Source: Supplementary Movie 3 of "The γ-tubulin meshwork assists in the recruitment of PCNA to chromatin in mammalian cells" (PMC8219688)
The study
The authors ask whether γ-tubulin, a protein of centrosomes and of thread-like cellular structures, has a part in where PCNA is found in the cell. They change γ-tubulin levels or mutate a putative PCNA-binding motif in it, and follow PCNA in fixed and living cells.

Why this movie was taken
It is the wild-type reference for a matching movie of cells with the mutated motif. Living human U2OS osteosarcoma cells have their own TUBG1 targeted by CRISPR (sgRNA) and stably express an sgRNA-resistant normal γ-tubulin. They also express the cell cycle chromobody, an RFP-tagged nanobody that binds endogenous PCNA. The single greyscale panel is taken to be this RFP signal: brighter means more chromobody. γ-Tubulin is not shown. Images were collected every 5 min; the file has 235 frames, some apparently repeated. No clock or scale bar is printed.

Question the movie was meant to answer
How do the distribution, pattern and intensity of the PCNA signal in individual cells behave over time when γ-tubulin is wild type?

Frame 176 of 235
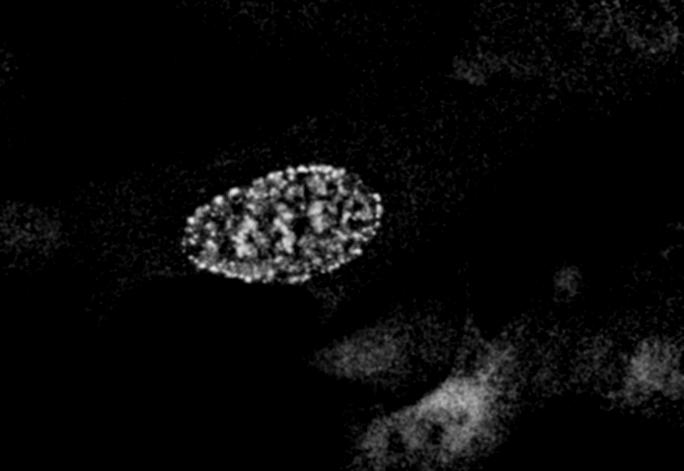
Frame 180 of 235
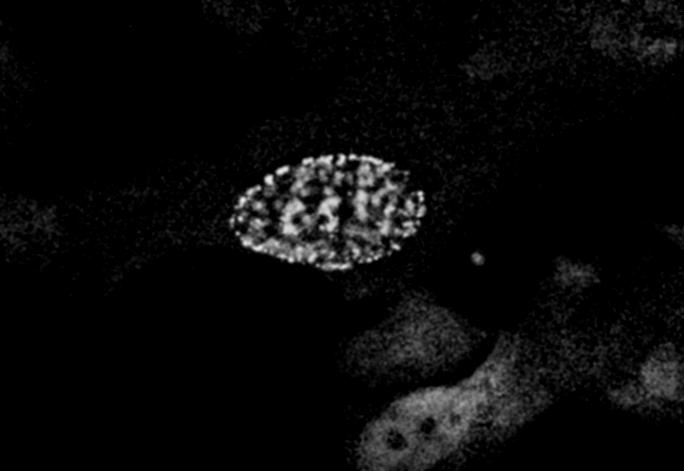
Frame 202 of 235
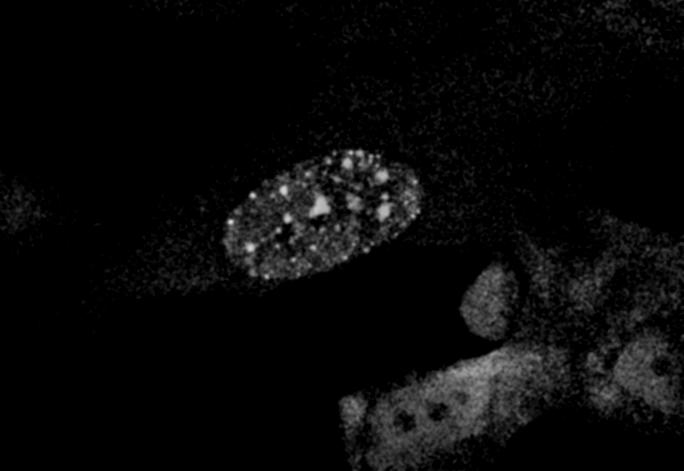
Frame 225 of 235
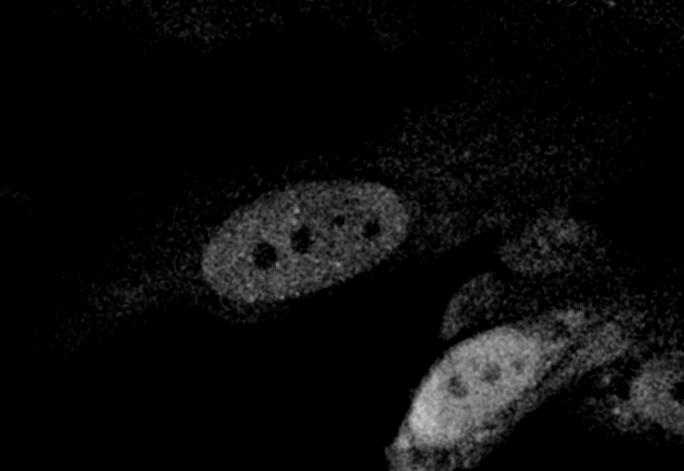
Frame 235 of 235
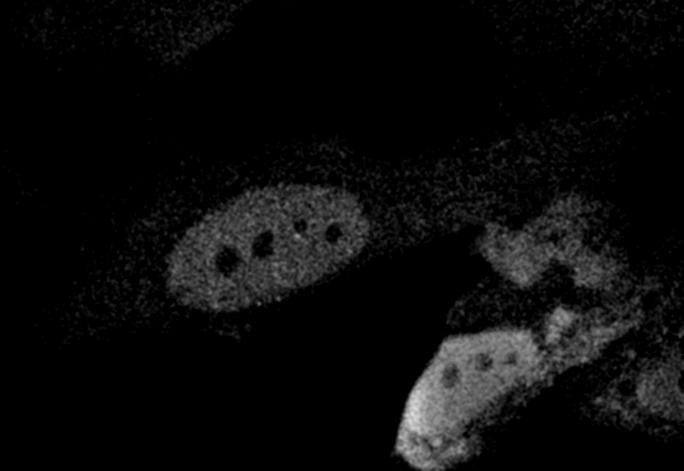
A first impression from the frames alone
Diffuse PCNA returns as a sweep from one end of the nucleus. Seen: at 202-203 an even haze fills the far end while the opposite end keeps clusters with dark gaps; by 209 the haze is even throughout. Known: free PCNA should spread through a nucleus within seconds to minutes. Inference: a one-sided haze that persists across sampled frames is hard to explain as a free pool alone. It could be PCNA on chromatin too fine to resolve, a slowly exchanging bound pool, regional timing of replication completion, or a tilted focal plane.

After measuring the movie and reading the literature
PCNA glow is one-sided, but no travelling sweep
In one cell finishing DNA copying, the even PCNA glow is brighter at one end of the nucleus in five frames running, but it evens out, returns and flickers for about an hour more, so it is not a wave crossing the nucleus; focus or image processing is the likelier cause, though this is not proven.

When a cell leaves S phase, PCNA is released from replication foci and the nucleus becomes evenly lit. The first reader saw this glow return from one end and asked whether it travels. What follows is one event in one cell. Raw data, z-stacks and FRAP are not available, so the cause cannot be tested here.

The stills were read correctly. With foci and nucleoli masked, the far (left) half is over 1.2 times brighter in 5 of 5 frames from 199 to 203, rising to 1.79, and in 0 of 9 frames just before. But every frame shows no advancing front: the ratio is 1.08 at 204 and 0.96 at 205, back to about 1.5 at 206-207, and 1.09 at 208. After dispersal, with few foci left, it still exceeds 1.2 in 9 of 27 frames, switching from 1.47 to 0.99 in one step (217-218). The travelling sweep is therefore rejected; the lean is not.

A technical bias is the likelier source. The Methods state rolling-ball background subtraction, and over half of all pixels are clipped to zero. An ImageJ-like subtraction made a uniform synthetic nucleus one-sided at some radii. A tilted nucleus in a shifting single plane would do the same.

Several results speak against this. A neighbouring nucleus with diffuse PCNA signal, measured in 51 frames, differs over 1.2-fold in only 6 and reaches 1.39 in only 1, so the studied nucleus is unusually uneven. The lean clusters around the end of S phase: 6 of 9 frames in 209-217 but 3 of 18 in 218-235. The simulation never reached the observed size toward the left. Surrounding intensity gave no sign of focus change, disc fits were indecisive, and a noise test failed its own control.

Earlier completion of replication at the left end is a real alternative: left haze rises from 199 while the right waits until 204, and the right kept more foci. The evenness at 204-205 followed by renewed lean at 206-207 is hard to fit with it. I give it about 20% as a contributor and 12% as the main novel reading. The one dispersal followed in another movie showed no fixed direction, with weak signal.

The source figures, Fig. 7 and Supplementary Fig. 9, do not show or plot this. Uniform PCNA after late-S foci is the known S/G2 mark (PMC5464964), and unbound PCNA diffuses fast (PMC4725372).

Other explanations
(a) Within the technical class, tilt or focus and subtraction cannot be separated; nucleolus x=0.35 falls 15.3 to 10.2 in left-bright frames, slightly favouring subtraction, but the other right-hand nucleolus (x=0.59) hardly changes, 13.0 to 11.4. (b) Real regional timing, the left end finishing late-S replication 15-25 min earlier (about 20%, at least as a contributor). For: left haze rises from 199, right only at 204; the right kept more foci (0.41 v 0.31 of area at 200); 5 of 5 frames. Against: evenness at 204-205 then return at 206-207; same lean in 9 of 27 later frames. (c) Bound, unresolved or slowly exchanging PCNA at the left (about 10%): fits the clustering near the end of S phase; hard to fit with right haze nearly doubling in one frame and falling again. (d) Slow free diffusion: very unlikely; 11-15 um2/s is cited for PCNA, which should equalise a nucleus within seconds to tens of seconds (inference). Remainder about 10% undetermined.

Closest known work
Nearest opened: PMC5464964: bright late-S foci giving way to uniform PCNA marks S/G2. Same transition; differs: whole-nucleus distribution width, no direction. PMC4725372 (opened): bound PCNA plus a fast nucleoplasmic pool; no directional haze in the passages read. PMC4829661 and PMC2851568 (not opened; search openings only): neighbouring replication sites activated in sequence. Left as new: only a possible one-sided lean in one cell, cause unknown; nothing established.

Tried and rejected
Local-noise test: SD ratio 1.00-1.04 between dim and bright halves looked like subtraction, but in other cells noise does not rise with brightness (log slope -0.17), so it has no power and is not used. Disc-shaped patch: no better than half-plane or gradient. Overall brightness v lean in 209-235: Spearman 0.35, p=0.07, inconclusive. Untrimmed-ball simulation: no bias. First neighbour control failed by segmentation; the repeat worked for the lower nucleus but lost the upper one after about frame 61. The claim in my first version that the lean is a plain flicker was weakened by this control.

